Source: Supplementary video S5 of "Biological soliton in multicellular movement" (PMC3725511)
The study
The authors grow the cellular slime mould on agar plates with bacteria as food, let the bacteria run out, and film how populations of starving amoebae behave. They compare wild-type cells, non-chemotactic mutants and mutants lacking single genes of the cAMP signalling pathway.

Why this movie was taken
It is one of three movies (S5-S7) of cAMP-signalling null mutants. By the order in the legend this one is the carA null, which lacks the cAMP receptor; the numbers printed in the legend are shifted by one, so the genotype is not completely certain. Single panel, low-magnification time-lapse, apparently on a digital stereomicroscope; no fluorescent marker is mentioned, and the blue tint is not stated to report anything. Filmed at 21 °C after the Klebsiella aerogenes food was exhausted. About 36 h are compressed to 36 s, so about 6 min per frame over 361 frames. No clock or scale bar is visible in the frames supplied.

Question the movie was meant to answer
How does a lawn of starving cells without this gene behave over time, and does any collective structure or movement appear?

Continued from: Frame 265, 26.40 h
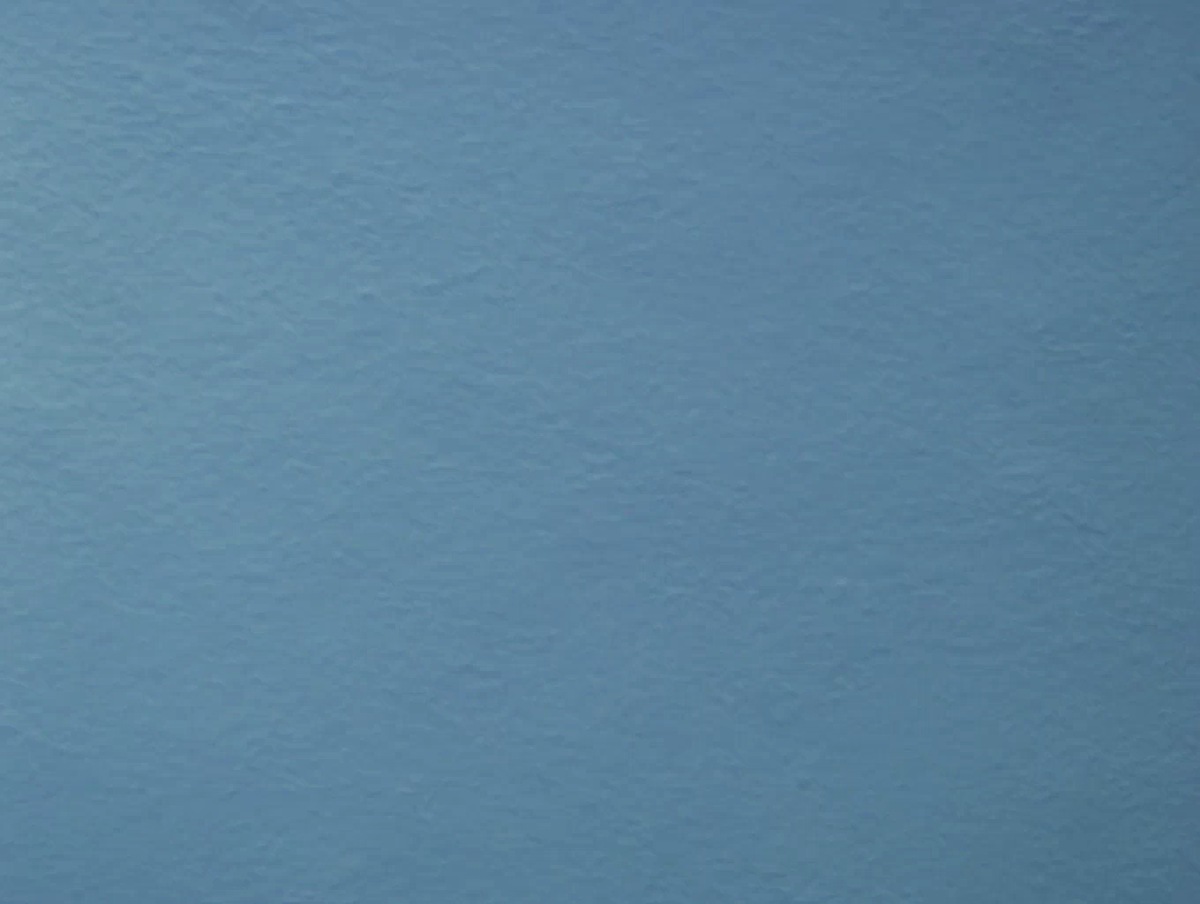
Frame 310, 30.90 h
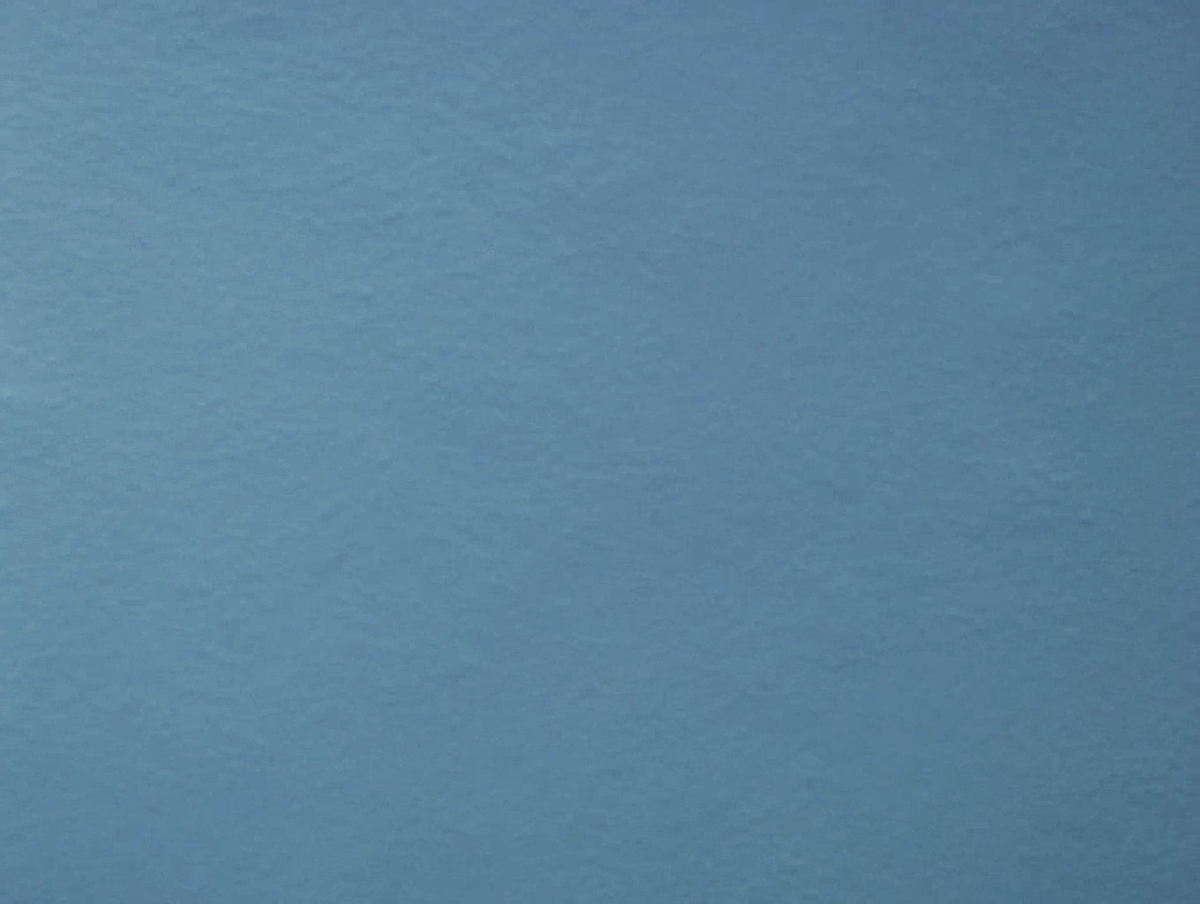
The starving amoebae remain one unaggregated sheet at 30.90 h, with no stream, mound, slug, cleared zone or travelling band. Wild-type cells would typically have become spores and stalk by now. These cells have probably stayed amoebae, living on what autophagy can recover from their own contents, because sporulation normally depends on first building a multicellular body.

The fine relief is softer than at 26.40 h, but most of that difference is video sharpness, which recovers and decays repeatedly. Between equally sharp views at 26.40 h and 30.00 h the relief loses only about a twentieth, so the levelling that ran through earlier hours has slowed as the sheet approaches an even layer. Slow exhaustion or shrinkage of cells could contribute to this small loss, but nothing suggests a sudden collapse.

The small bumps near the centre are no longer distinct by 27.20 h. They may have been brief heaps, or the image may have lost them. Either way, no larger group replaces them, as expected if chance contacts are not reinforced by cAMP recruitment or developmental adhesion.

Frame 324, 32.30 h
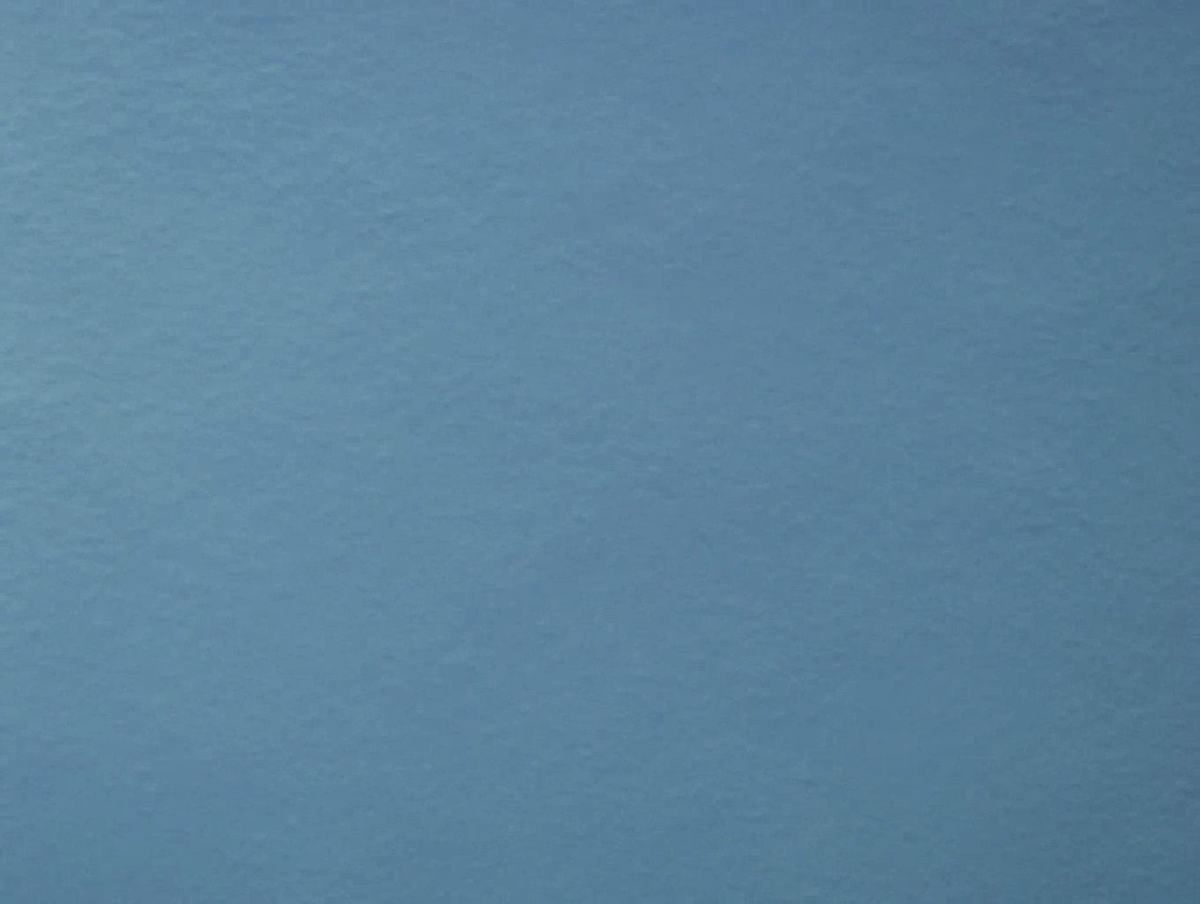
The starving amoebae take no visible collective step over these 84 minutes: they remain one unaggregated sheet, with no stream, mound, cleared zone or travelling band. The fine relief changes pattern without drifting in a shared direction. It looks crisper around 31.20 h and then softens again, a reversal that suits varying image sharpness better than cells clumping and dispersing.

Unguided crawling could account for this combination of local change and overall uniformity. At speeds known from other work, a cell turning at random would probably stray only about a hundred micrometres in this time, and less in a crowded lawn. Such wandering swaps neighbours and evens out chance differences in density, whereas cAMP relay would amplify them into aggregation centres. The fine pattern is still almost entirely replaced in little more than an hour, about as fast as in the first hours, whereas static remains in the wild-type movie keep theirs. Many amoebae are therefore probably still crawling, though single cells are not resolved and their number cannot be given.

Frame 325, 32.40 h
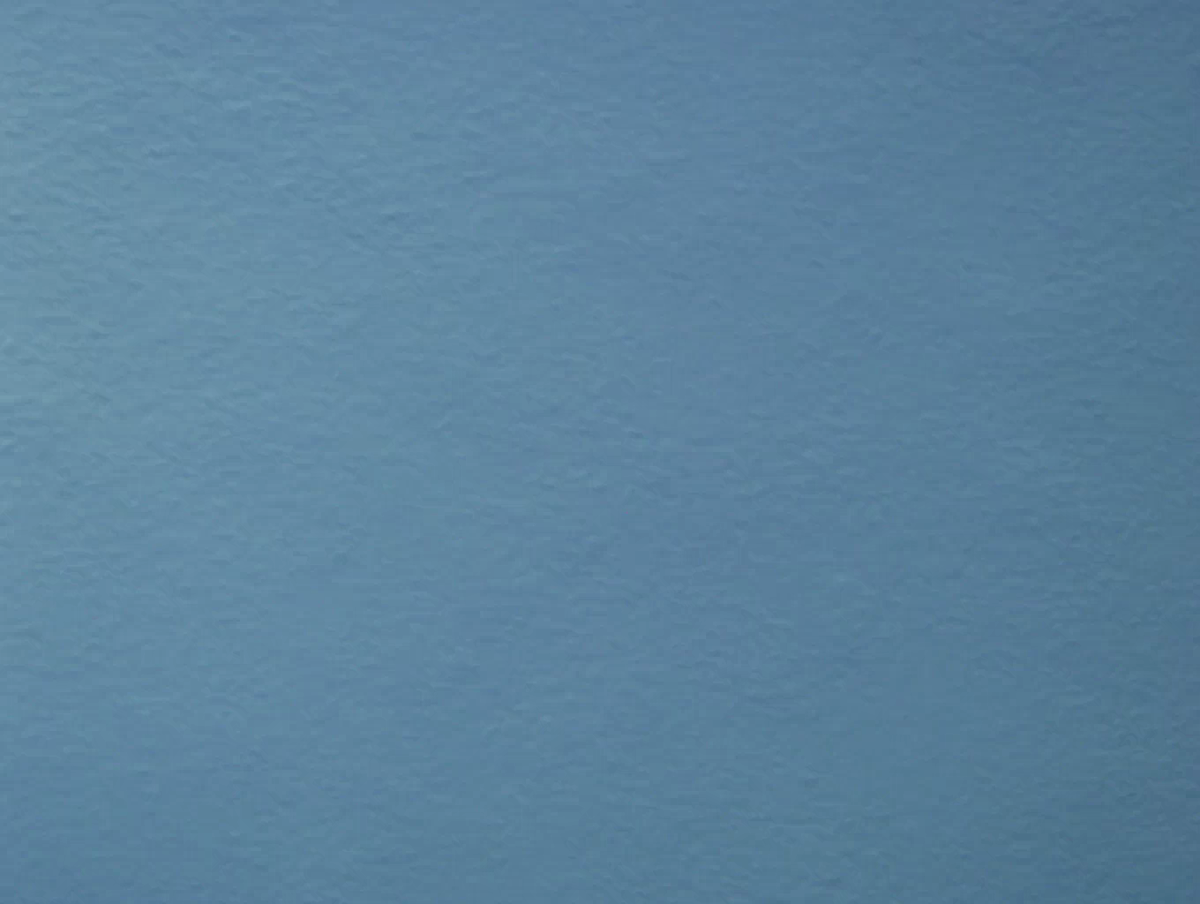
The starving amoebae take no collective step in these six minutes: they remain one unaggregated sheet, with no stream, mound, cleared zone or travelling band. The fine relief sharpens abruptly across the whole lawn, most obviously on the better-lit side. Such a simultaneous change is more likely refreshed video detail than cells clumping, since crawling amoebae would cover only a few cell lengths in this time.

The clearer view is still informative. The lawn's surface keeps small, closely spaced bumps, so the cell layer has not collapsed, but they are about a third shallower than in the similarly sharp and equally lit view at 8.40 h. A day of possible chance contacts has therefore levelled the sheet rather than built visible aggregates, as expected if neither cAMP recruitment nor developmental adhesion reinforces those contacts. The levelling could reflect cells spreading evenly, cells shrinking as they starve, or loss of bacteria and moisture, and relief alone cannot say which.

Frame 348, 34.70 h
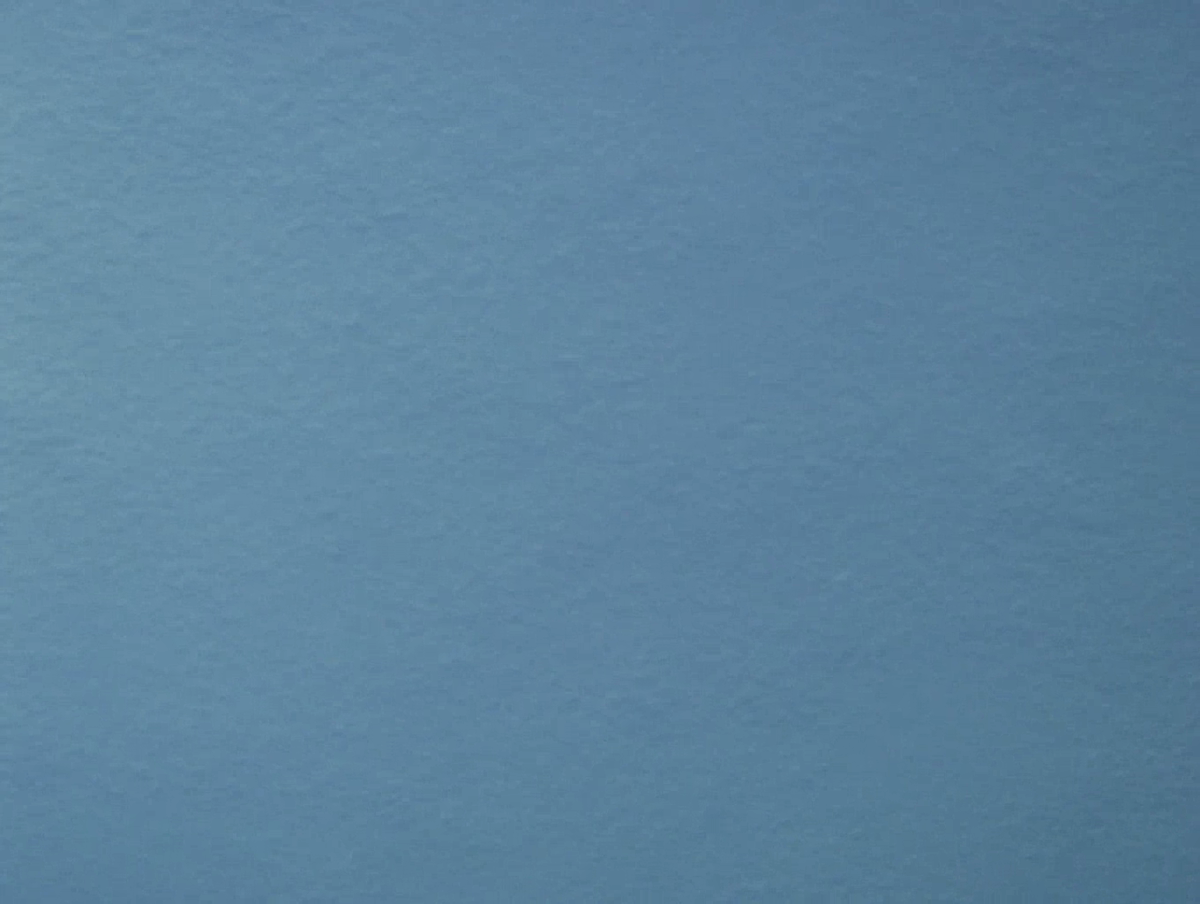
The starving amoebae remain one unaggregated sheet at 34.70 h, with no late recovery of collective behaviour: no stream, mound, cleared zone or travelling band appears over these 2.3 h. The fine bumps change pattern without merging or drifting together. Their relief softens, sharpens around 33.60 h and softens again, which is image sharpness; the sharp view at 33.60 h is only slightly shallower than the one at 32.40 h, so the sheet is now close to level.

The lasting failure to gather fits a carA null, but it cannot by itself identify the missing component. The companion lawns in the same study, listed as lacking gbpB and acaA, also stay unaggregated sheets. Detection and synthesis are links in the same relay loop, so losing either stops the signal spreading and leaves the early developmental genes poorly induced; in other work, cells without ACA make little of the early adhesion proteins csA and DdCAD1 (PMC3316131). Adding cAMP pulses could help separate the two, since cells lacking only synthesis should respond far better than cells lacking cAR1.

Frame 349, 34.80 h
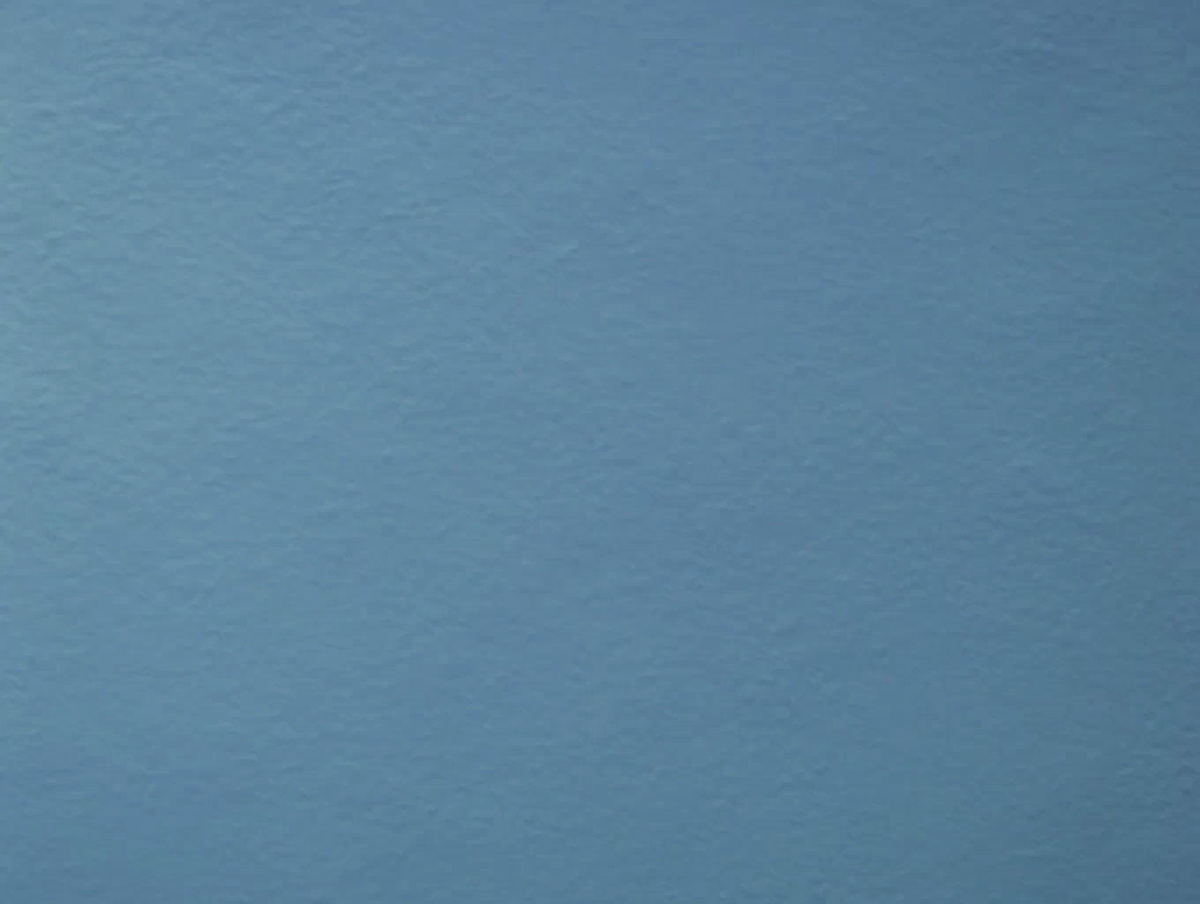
The starving amoebae take no collective step in these six minutes: they remain one unaggregated sheet, with no stream, mound, cleared zone or travelling band. The fine bumps look crisper across much of the lawn, including its dimmer side, but they have not merged or shifted together. So broad a change in one frame again suggests refreshed video detail rather than cells clumping, and it shows that the extra softness at 34.70 h was mostly an imaging effect. Even this sharp view is no deeper than that at 33.60 h, so the slow levelling of the sheet has not reversed.

One small bright bump near the centre keeps its place without recruiting neighbours, so it may be a passive heap or a surface feature. The sheet therefore still fits cells that cannot turn local contacts into long-range gathering. Relief alone cannot show how many of these amoebae are alive this late in starvation; giving them fresh bacteria would test that, since surviving cells should resume feeding and dividing.

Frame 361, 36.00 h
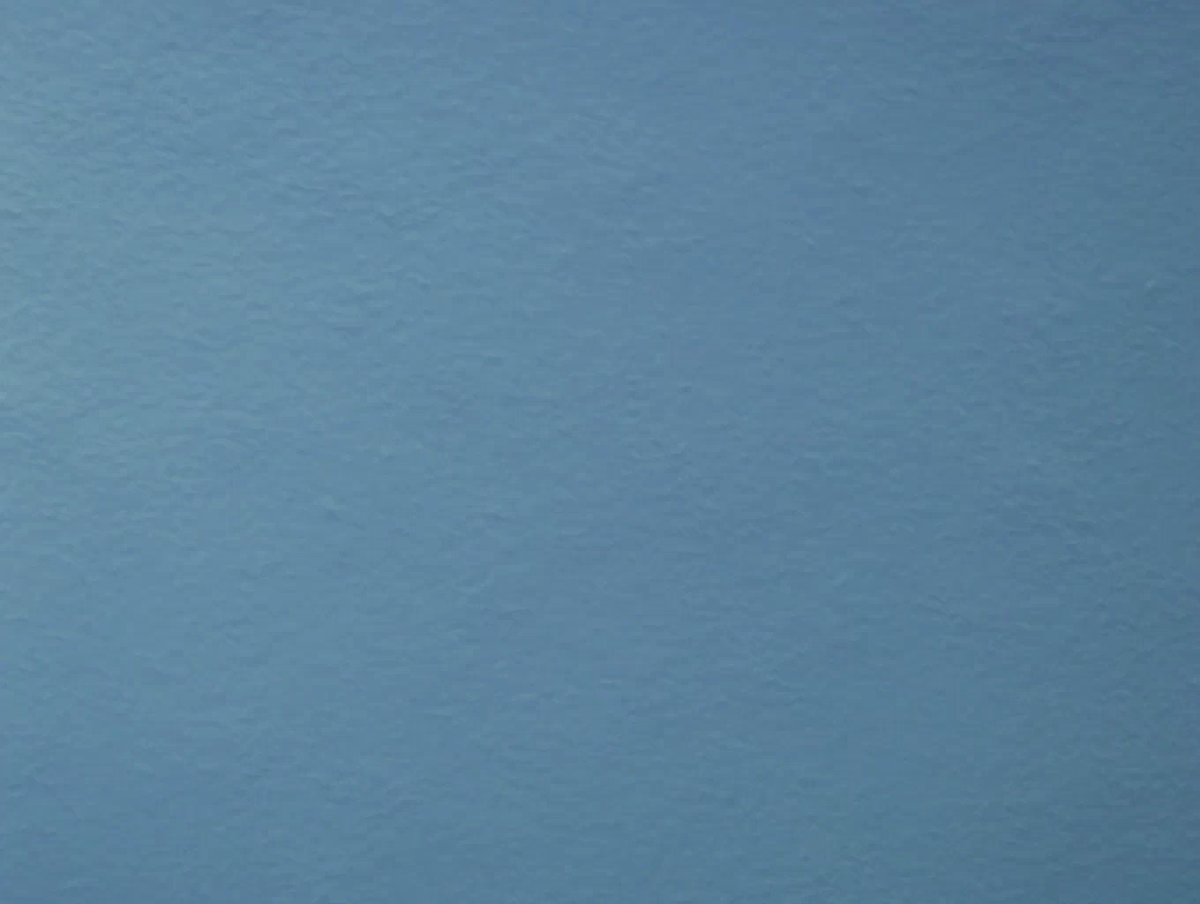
The starving amoebae end the movie as they began in one respect: they form one unaggregated sheet, with no stream, mound, cleared zone or travelling band by 36.00 h. They have not left the lawn unchanged, however. Its relief is now about half as deep as in the equally sharp view at 4.80 h, so the population has levelled out instead of gathering. The pattern at 36.00 h also differs almost completely from the comparably sharp view at 34.80 h, with no shared drift. Static remains in the wild-type movie keep their pattern over such an interval, so continued local crawling is the likelier cause, though single cells are not resolved. The small bump near the centre is no longer distinct, so a temporary heap now looks likelier than the fixed surface feature I suggested at 34.80 h.

Over the whole movie, then, this lawn shows no collective structure or movement. If it is the carA null, losing cAMP detection probably removes both long-range recruitment and the developmental induction of adhesion, so chance contacts never build into larger groups. Re-expressing cAR1 in these cells would test that link directly.

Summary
Starving *Dictyostelium* normally gather by relaying cAMP: cells detect a pulse through cAR1, crawl toward its source and release more. The same pulses switch on early developmental genes, including those for adhesion (PMC5055082). Without cAR1, the probable defect here, cells should lose both guidance and much of that programme.

The lawn was a continuous, finely bumpy sheet at 0.00 h and was still one at 36.00 h. Its fine relief sharpened over the first 5 h, probably as the last bacteria were eaten, then the whole surface slowly levelled: between equally sharp views its relief halved from 4.80 to 36.00 h, most of it before about 22 h. Brief brightening at 6-8 h was lighting, and repeated softening and sharpening was video detail; neither explains the lasting decline. No streams, mounds, slugs or fruiting bodies formed, whereas the wild-type lawn of the same study streamed about 3 h into its movie and had made fruiting bodies by about 19 h. The bump pattern was replaced almost completely every hour or so without merging or drifting together, up to the end, so cells probably kept crawling unguided. Single amoebae are not resolved, so survival and motility cannot be counted.

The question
The starving lawn stayed unaggregated for about 36 h, and no collective structure or movement appeared at a visible scale; it grew flatter instead. The movie answers this clearly for large structures: the same comparison readily shows the wild-type streams and the moving ridges of KI-5 cells in companion movies. It answers only partly for weak movement. Frames about six minutes apart could hide cAMP waves, and no regular waves stand out just before streaming in the wild-type movie either. It does not show why the cells fail to gather. The genotype is uncertain, and the companion lawns listed as lacking gbpB and acaA also stay as sheets, so the appearance does not single out the receptor.

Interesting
First, the lawn levels as it starves. Spreading of unguided cells, loss of leftover bacteria, cell shrinkage or drying could each contribute; the broad swells also flatten in the two companion mutant lawns, so this is not specific to one gene. Confidence is high for the levelling and low for its cause. Measuring layer thickness and cell number, with bacteria washed away beforehand, would test it.

Second, one spot beside the better-lit edge gains prominence from about 8 h, stands out most at 14-16 h, and sinks to about half by 20 h without streams. It may be a loose heap of cells that forms by chance and disperses because developmental adhesion is never induced. Confidence is low to moderate. Labelled cells, with and without an adhesion protein expressed from a constitutive promoter, would test this.

Third, no travelling bands form, although non-chemotactic KI-5 cells make them. KI cells lose their bands when TgrB1 is deleted (PMC7213982), and cAMP pulses induce tgrB1, so losing this gene may remove contact-based following as well as guidance. Confidence is moderate to high for the absence of large bands and low for the cause. Measuring following in colliding pairs, then re-expressing cAR1 or expressing TgrB1 and TgrC1, would test the link.

